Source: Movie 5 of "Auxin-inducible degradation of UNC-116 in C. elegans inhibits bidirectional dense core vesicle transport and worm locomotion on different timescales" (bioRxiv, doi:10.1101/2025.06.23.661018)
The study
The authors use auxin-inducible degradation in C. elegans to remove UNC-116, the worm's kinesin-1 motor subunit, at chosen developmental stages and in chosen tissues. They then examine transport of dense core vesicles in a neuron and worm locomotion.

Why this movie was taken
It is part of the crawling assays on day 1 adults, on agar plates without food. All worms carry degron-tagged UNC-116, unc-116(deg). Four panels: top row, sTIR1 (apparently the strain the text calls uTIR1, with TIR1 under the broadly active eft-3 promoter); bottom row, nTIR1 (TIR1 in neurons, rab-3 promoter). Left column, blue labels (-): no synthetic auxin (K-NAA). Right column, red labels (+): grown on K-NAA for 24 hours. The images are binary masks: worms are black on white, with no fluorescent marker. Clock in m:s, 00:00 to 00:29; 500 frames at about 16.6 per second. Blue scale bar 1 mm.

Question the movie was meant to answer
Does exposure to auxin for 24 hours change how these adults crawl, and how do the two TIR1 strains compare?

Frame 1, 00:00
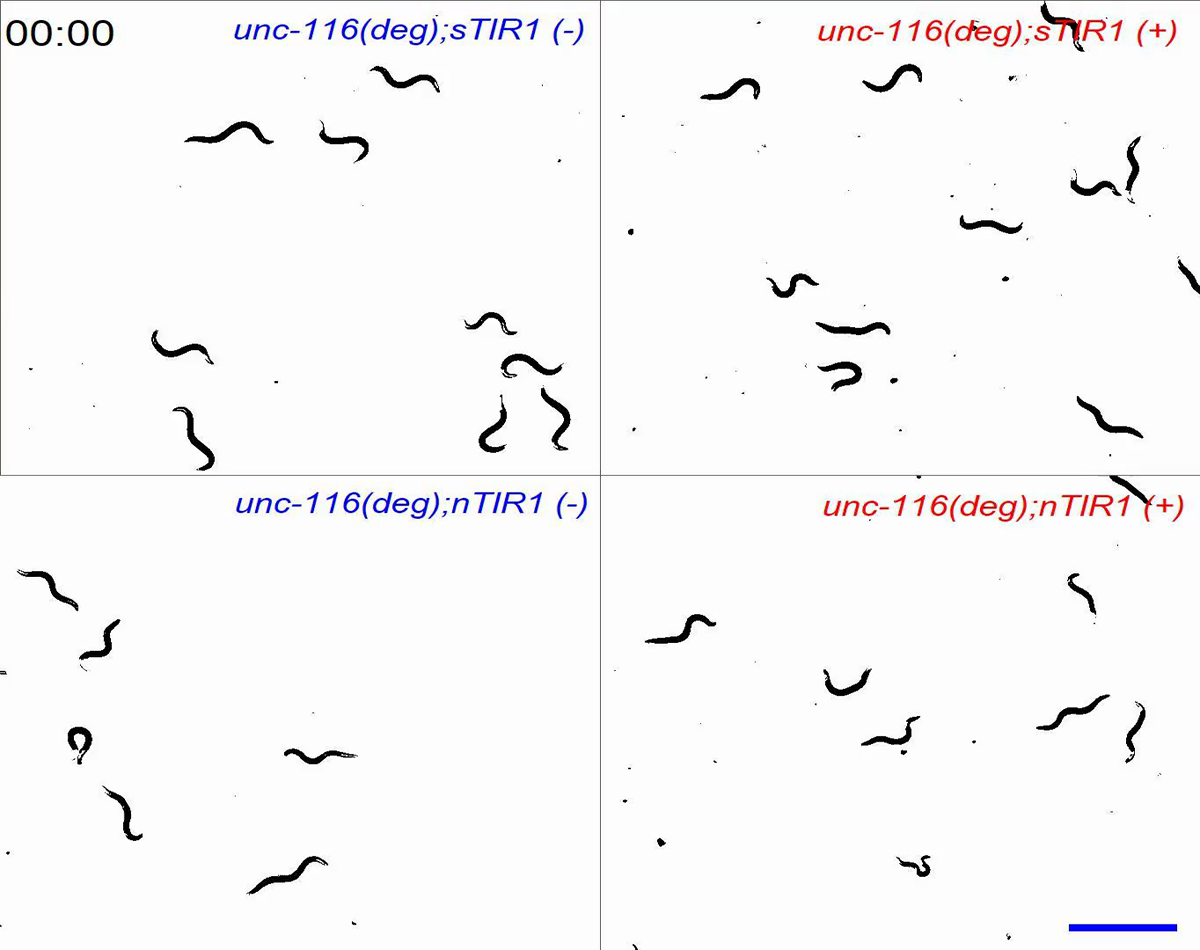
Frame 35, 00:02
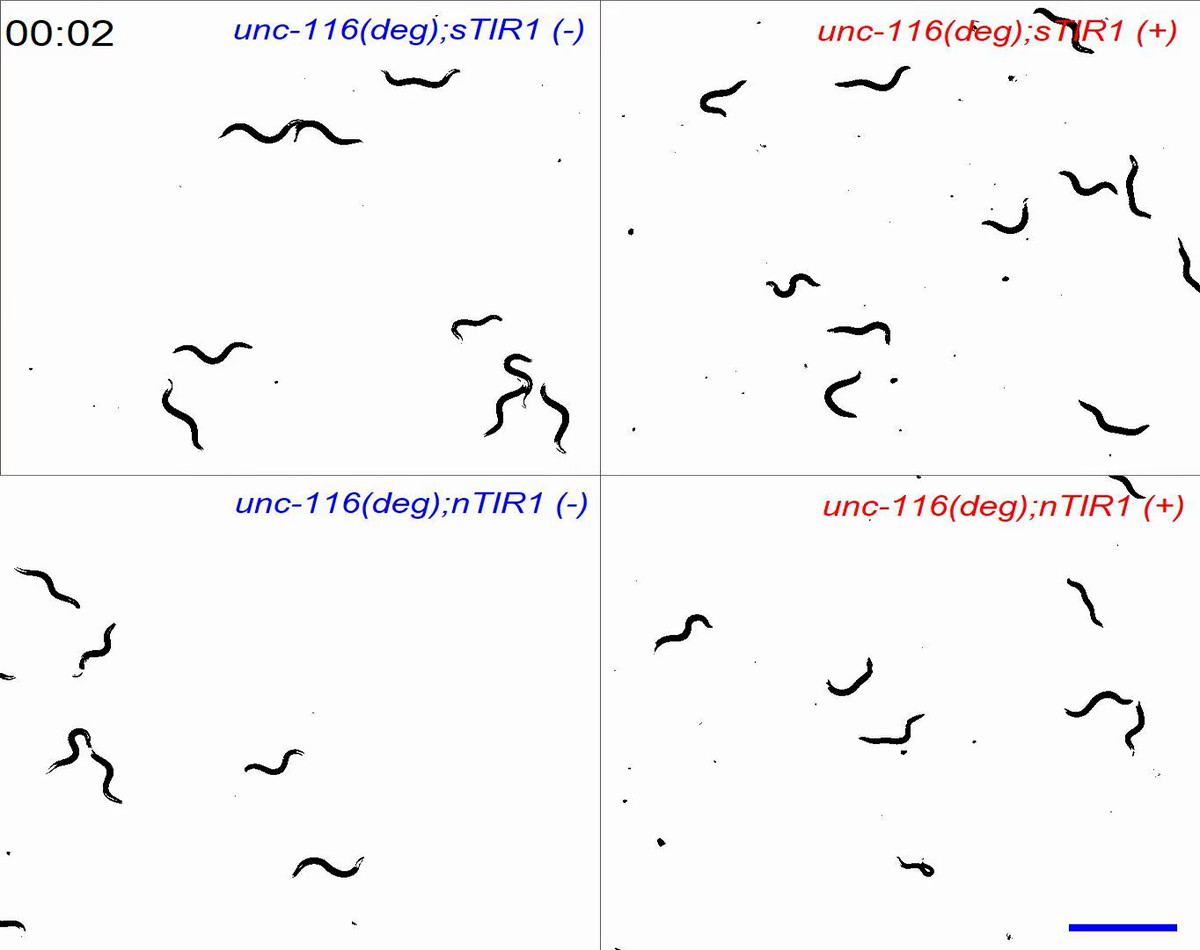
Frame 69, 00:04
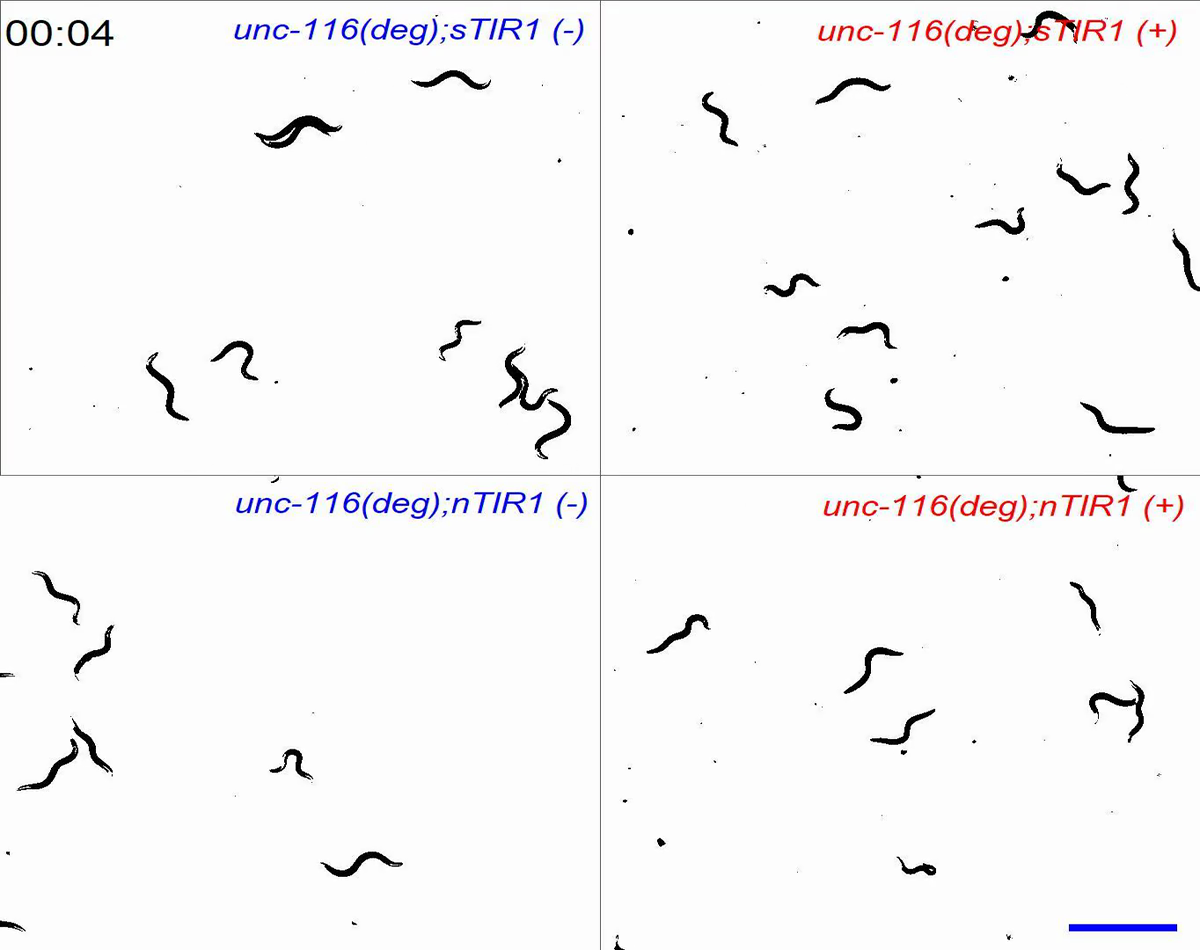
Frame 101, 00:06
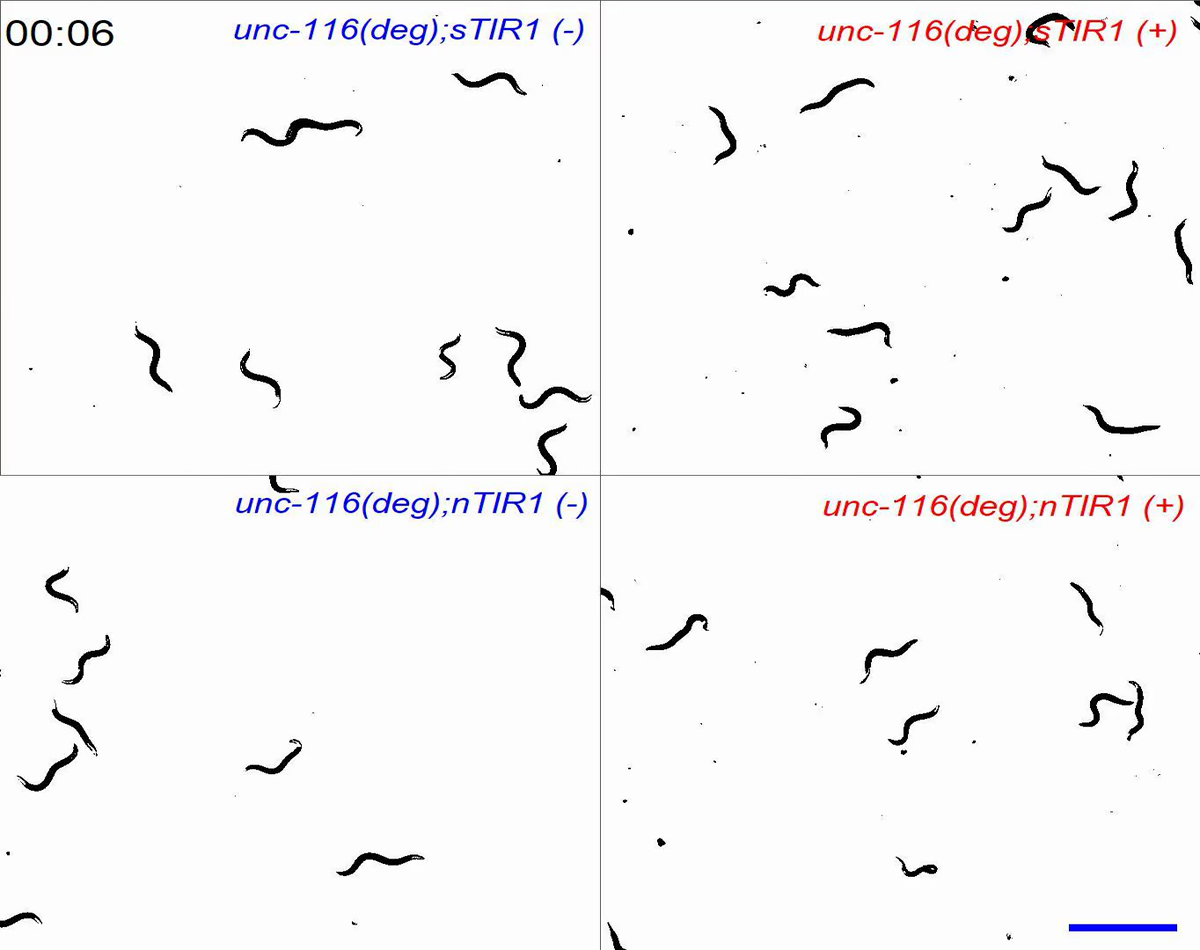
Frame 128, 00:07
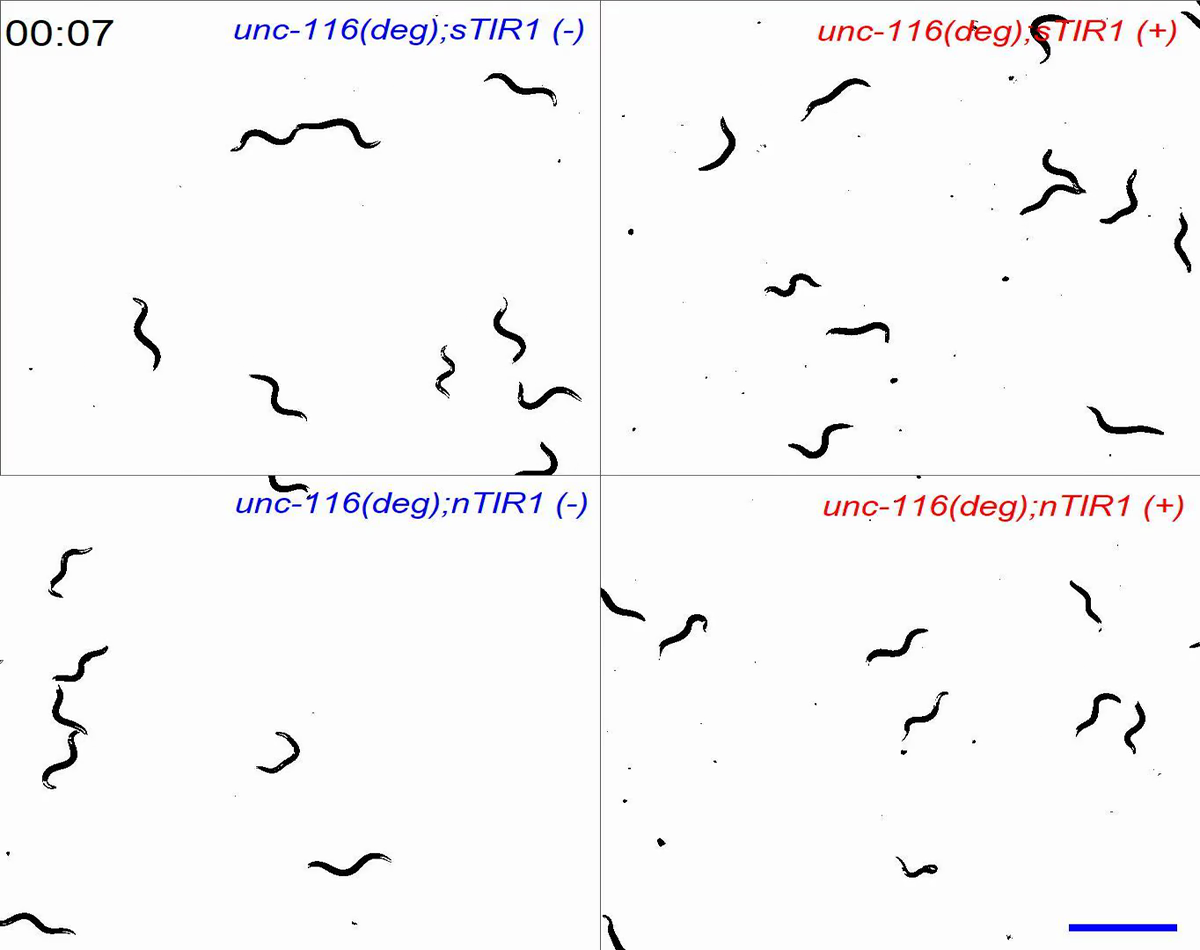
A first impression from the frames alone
Similar slowing in the two treated strains comes from different behaviour: sTIR1 worms reshape and curl without travelling, most nTIR1 worms hold a posture. In the frames, treated sTIR1 worms keep changing shape (loops, hooks, C to S) but gain little ground. Several treated nTIR1 worms keep nearly the same S or U for seconds while a few siblings run. The notes' speeds are nearly equal (about 0.06 and 0.05 mm/s), so a speed measure alone would hide this. TIR1 is broad in one strain and neuronal in the other. Inference: broad loss may disturb conversion of bends into a travelling wave (muscle, other tissues, or more complete depletion), while neuronal loss makes bouts of drive rarer. Strain background and chance in one plate per group are alternatives.

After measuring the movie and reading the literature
Two kinesin-depleted worm strains are not clearly different
In one film of slow worms that lost a transport motor broadly or with a neuron-specific system, still, curled and running animals occur in both groups, so the idea that one group writhes in place while the other freezes is not supported.

The tests that would identify a cause cannot be run here: no replicate nTIR1 crawling film, no muscle-only depletion, no per-worm measure of UNC-116. This report therefore concerns one plate per group: 9 sTIR1+ and 8 nTIR1+ tracked worms.

Kinesin-1 (UNC-116) was degraded for 24 h broadly (sTIR1+) or with neuronal TIR1 (nTIR1+). The first reader proposed that similar slowness hides two behaviours: writhing without travel in sTIR1+, held postures in nTIR1+.

The slowing is seen. All 9 sTIR1+ and all 8 nTIR1+ worms are below their untreated siblings' median speed; group medians are 56 and 39 um/s against 139 and 105.

The split is not demonstrated. Three of 8 nTIR1+ worms are still for at least half the time, so 'most' is wrong, and 3 of 9 sTIR1+ worms are equally still; the longest hold, 9.9 s, is in sTIR1+. Eight of 9 sTIR1+ worms change shape less than the sibling median. None of 9 exceeds all untreated worms in shape change per distance, while 4 of 8 nTIR1+ do, the reverse of the claim, though partly an effect of dividing by little travel. The pooled ratio between strains is 0.99, interval 0.61-1.46. Coils occur in both; one nTIR1+ worm is coiled for the last 7 s, and counting it removes the curl difference (p=0.024 to 0.17).

Some measures favour the reader. Reshaping with little travel is commoner in sTIR1+ (11% and 5% of time, uncorrected p=0.03-0.05), and holding tends higher in nTIR1+ (p=0.07-0.11). Others count against my own reading of a shared defect: nTIR1+ is more spread, so equal pooled ratios do not prove equal behaviour.

Movie 4, the same strains swimming, shows lasting loops in 2 of 7 nTIR1+ and 0 of 6 sTIR1+ worms. After 72 h of broad depletion worms are nearly still, although these are also small, developmentally affected animals.

I infer reduced bend generation in both groups, graded across animals (about 65%). Unequal activity of the nTIR1 array might widen that group's spread; this is untested.

Fig. 7B plots similarly low speeds in 58 and 55 worms, with the medians in the opposite order from this plate. The nearest paper opened is the published version, PMC13070256, which calls the phenotypes similar. In what I read it has no posture analysis. Nothing new is established; a modest difference in pausing remains possible.

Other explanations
1. The reader's version: broad loss disrupts conversion of bends into travel, neuronal loss makes drive rarer (about 5%). For: busy-without-travel; sTIR1+ shape per distance and displacement per wave each slightly worse than siblings (p=0.016 and 0.025). Against: the same measures do not differ between treated strains (p=0.67 and 0.54); 0 of 9 sTIR1+ outside the untreated range; 72 h broad loss gives stillness; Movie 4 loops are mainly in nTIR1+. Untested: muscle-only TIR1.
2. Small real excess of pausing in nTIR1+ (about 25%, can coexist). For: same direction at five thresholds. Against: p=0.07-0.11; p=0.30 among larger worms (5 nTIR1+); 3 of 8 and 3 of 9 mostly still; untreated nTIR1 also pauses more than untreated sTIR1 (0.12 and 0.01).
3. Unequal TIR1 array activity, or size and plate mixture, widens the nTIR1+ spread (about 45%, untested). For: array strain; 6-104 um/s crawling; 0-38.5 bends in 7 swimmers. Against: area-speed rho 0.62, p=0.10; a 2026 array toolkit noticed no significant within-tissue mosaicism.
4. Mask or tracking artefact: unlikely for the slowing; contacts and coils bias curl measures, as the excluded coil shows.

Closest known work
Nearest: PMC13070256 (opened by passages), published version of this study. Same: strains, assay and a 'similar uncoordinated phenotype' in all cells or just neurons. Different: no posture analysis found. Left as new: nothing established, only that a posture contrast was looked for in one film and not demonstrated. 
PMC11423817 (opened by passages): unc-116(rf) and klc mutants move poorly; germline mutants, body bends and maximum speed, no broad-versus-neuronal comparison. 
PMC13692767 (opened by passages): TIR1 arrays in embryos, 50-90% transmission, no significant within-tissue mosaicism noticed; one neuronal-promoter array was non-specific. 
PMC8045686 (not opened, search result): single-copy neuronal and muscle TIR1 strains.

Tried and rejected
Not possible here: replicate nTIR1 crawling films, muscle-only TIR1, per-worm UNC-116 or transgene signal. 
Run: shape change per um and per body length, wave speed, displacement per wave, straightness, amplitude, five hold thresholds, longest hold, size cut-offs, curl with and without the coiled animal, two tracklet lists, per-worm counts and a residual from the untreated shape-speed line. All p values uncorrected, one plate per group. 
Corrections to my first report: a check dropped a coiled nTIR1+ swimmer through a length filter, and a check restores it; a statement that treated worms share one shape-speed relation was too strong, because 4 of 8 nTIR1+ fall outside the untreated range of shape per distance; Movie 2 is now examined by eye and by its printed counts. Discarded: Movie 3 N2(-) mean in a check (plate debris). Movie 4 posture holding is qualitative (labels overlap worms, no swimming calibration).

